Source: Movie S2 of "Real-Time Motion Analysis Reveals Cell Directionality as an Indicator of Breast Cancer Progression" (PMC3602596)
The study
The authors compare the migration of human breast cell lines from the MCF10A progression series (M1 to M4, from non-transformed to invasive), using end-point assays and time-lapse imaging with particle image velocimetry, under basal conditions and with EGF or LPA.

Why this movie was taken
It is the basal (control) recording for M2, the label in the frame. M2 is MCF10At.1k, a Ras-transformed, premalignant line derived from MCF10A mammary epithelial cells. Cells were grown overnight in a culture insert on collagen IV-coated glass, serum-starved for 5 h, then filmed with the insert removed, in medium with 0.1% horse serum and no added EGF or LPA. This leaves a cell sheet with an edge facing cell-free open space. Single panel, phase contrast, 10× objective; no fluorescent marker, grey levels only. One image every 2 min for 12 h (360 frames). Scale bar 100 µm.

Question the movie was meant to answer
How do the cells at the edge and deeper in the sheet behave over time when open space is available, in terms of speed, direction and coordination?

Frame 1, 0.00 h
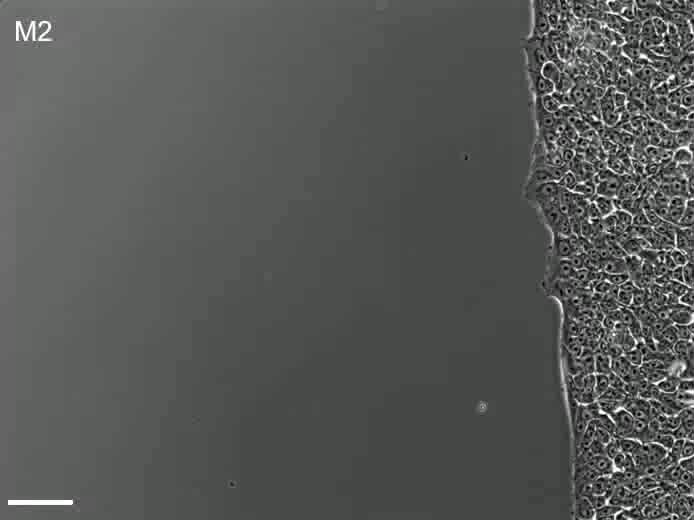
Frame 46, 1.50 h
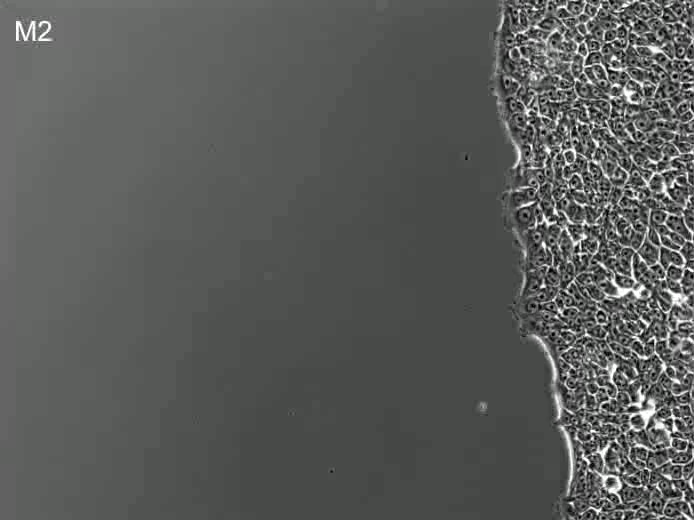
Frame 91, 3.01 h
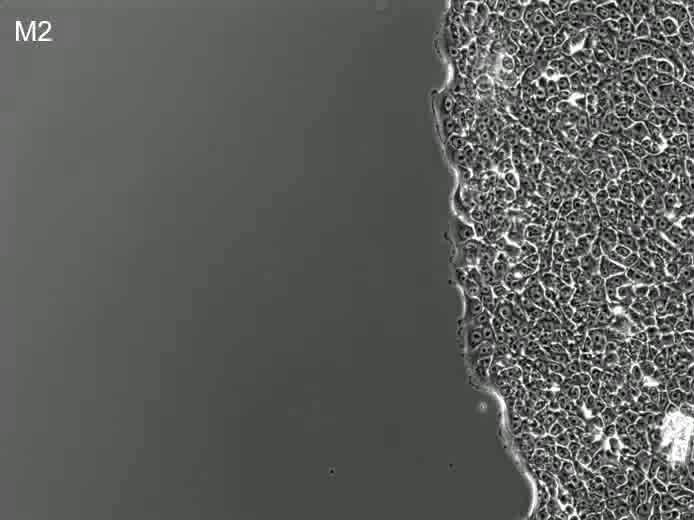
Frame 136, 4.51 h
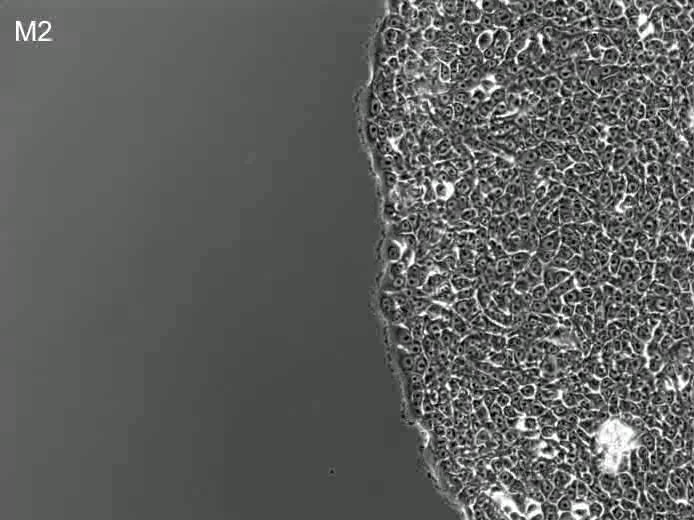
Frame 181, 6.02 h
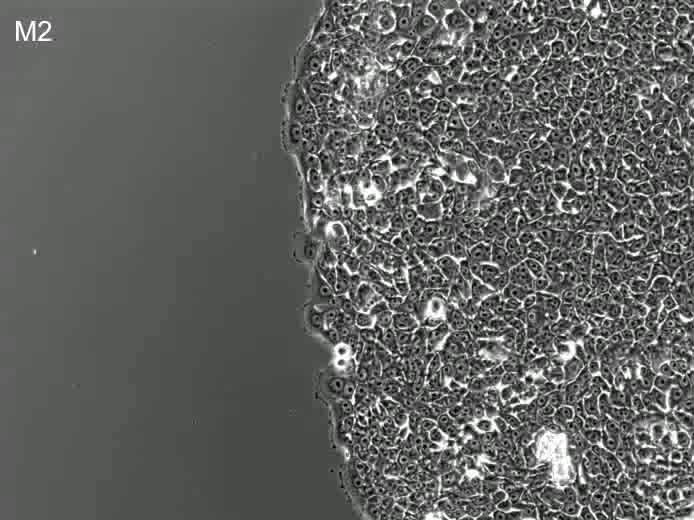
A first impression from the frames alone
Interior cells move outward before the edge does. Seen: for about 1.5 h after the free edge forms, cells behind the margin move outward faster than the edge cells and slide toward the lagging lower stretch. Motion is shared by about 3 h. My summary records no such early interior flow in the matching M1 and M4 controls. Established: in many other epithelia motility starts at the free edge and spreads backward. Inference: the confined M2 sheet may already store crowding pressure or carry directed flow, possibly because Ras keeps followers motile in low serum. Edge traction alone does not explain the order.

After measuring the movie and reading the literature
Cells behind the edge surge forward first
In one filmed sheet of Ras-transformed breast cells given open space, cells 100-200 µm behind the edge moved outward about twice as fast as the edge for the first hour, and the edge caught up only after about two hours.

The cause of this pattern is untested: there is one M2 well, no frames before barrier removal, no forces and no perturbation. The motion itself is clear.

What is there. Epithelial motion after release is usually described as starting at the edge and spreading back. In this movie the order is reversed. In the first half hour cells 100-200 µm deep moved outward at 25 µm/h, the margin at 7 and the traced edge at 13; in the next, 39, 19 and 21. The interior led in 11 of 11 blocks until 1.5 h and the lead was gone by 2-2.5 h. The deep zone also reached 30 µm/h before the margin in 11 of 11 blocks that could be timed. Debris did not move, other lags agree and kymographs show the same without PIV. Sliding toward the lagging lower stretch is real, but sideways flow exists at all depths from frame 1. The upper edge already creeps at 17 µm/h, so 'earlier and faster' is fairer than 'before'.

Does it repeat? M3 shows the speed lead in the first half hour (11/11 blocks), but its onset order is unresolved (6 of 10 earlier, 4 ties). M1 shows none reversed (0 of 7). M4 and M4+LPA show no lead. With one well per line, a line difference is only suggested.

Why. I favour an already motile interior running into a margin that is held back (about 50%). The lag is greatest where the edge is smooth and lacks lamellipodia. Stored pressure is less likely, since a compressed sheet should relax first at its free edge, whereas PIV lines shorten there. Net squeezing is clear only in the bottom stretch, and a crude, unvalidated density count did not show it. Ras is inference; M4 shares high phospho-ERK without the effect. A chance outward stream remains possible (about 25%).

Source paper. It calls movement minimal for the first 3 h and analyses 3-12 h. Figs 1-4, S1, S2, S5, S6 and S8 show nothing earlier.

Literature. The nearest paper opened, PMC6110746, has MDCK followers becoming mechanically active before leaders. What is left is an edge-wide velocity lead with onset moving toward the edge, not found in a limited open-access search. I rate it a new case of a known kind, needing replicate wells filmed from before release.

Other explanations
1. Pre-existing stream that happened to point outward in this well (about 25%). For: tangential flow and interior motion at frame 1; one well; only about 200 µm of depth in view; blocks share one flow field and are not independent. Against: outward lead over the whole 0.8 mm edge, flow strengthens and stays outward, same sign in M3. Needs replicates.

2. Stored crowding pressure released by the free edge (about 15%). For: dense sheet, highest mitotic rate in M2 (Fig S2). Against: a passively compressed sheet should relax first at its free edge; here the near-edge strip shortens outward. Mitomycin did not reduce M2 displacement (Fig 1D), but that covers 3-12 h.

3. Edge damaged or lifted at insert removal, then re-spreading (about 8%). For: patchy lag, smooth bright edge. Against: no debris or retraction seen; no such lead in M1 or M4+LPA. It could also be what holds the margin back.

4. Drift, fluid flow or PIV bias (about 2%). Against: static debris, lags and synthetic test, edge tracing and kymographs agree.

5. Edge cells pull the interior from the start. Disfavoured: front tension alone cannot make followers close in on a slower margin.

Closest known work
Nearest, opened in passages: PMC6110746. MDCK sheets released from confinement: for 30-45 min the margin has no lamellipodia while followers 2-6 layers back show higher traction and stress. Same: activity behind the margin precedes the margin. Differs: local, behind future leaders, tensile, before noticeable migration. Left as new: an outward velocity lead along the whole visible edge, with onset moving toward the edge, in one M2 well.

Others opened in passages
- PMC4109844: waves of coordination, acceleration and directionality travel backward from the edge; coordinated clusters form away from it. Opposite direction.
- PMC13404738, 2026 preprint: epicardial gap closure pushed by growth-mediated compression; many hours, front layer still fast.
- PMC13494834: confinement-pressure memory; 24-48 h read-outs.
- PMC8119502: activated KRas in MCF10A reduces collective migration; no barrier, no onset profile seen.

Abstracts only: PMC5990758, PMC7235313 (backward velocity or polarisation waves), PMC8514103, PMC9577106 (Ras or compression mechanics).

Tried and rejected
Went against the reading
- Spot counts showed no density rise behind the M2 edge. About 35 per 10^4 µm² in M1 and M2 at every time and depth; probably texture-limited, so not decisive.
- Material-line area in top/middle is nearly unchanged at 100-220 µm (0.96-1.05), so squeezing is not general.
- M3 onset order is unresolved: 6 earlier, 4 ties of 10; its speed lead is not significant at 0.5-1.5 h.
- M4, high in phospho-ERK, has no lead. Its first 0.5 h gives +4.6 µm/h only because the margin retracts faster than the interior.
- The top M2 edge already moves at frame 1.
- M4+LPA moves about 30 µm/h from frame 1 with no interior lead, so early speed alone does not create the pattern.

Method notes
- Windows of 29 px and 19 px agree; the smaller limit background near the edge.
- First bootstrap returned NaN from empty end blocks; redone in a check.
- M1 onset was timed at 10 µm/h because it rarely reaches 30.
- Several literature searches returned only off-topic papers.

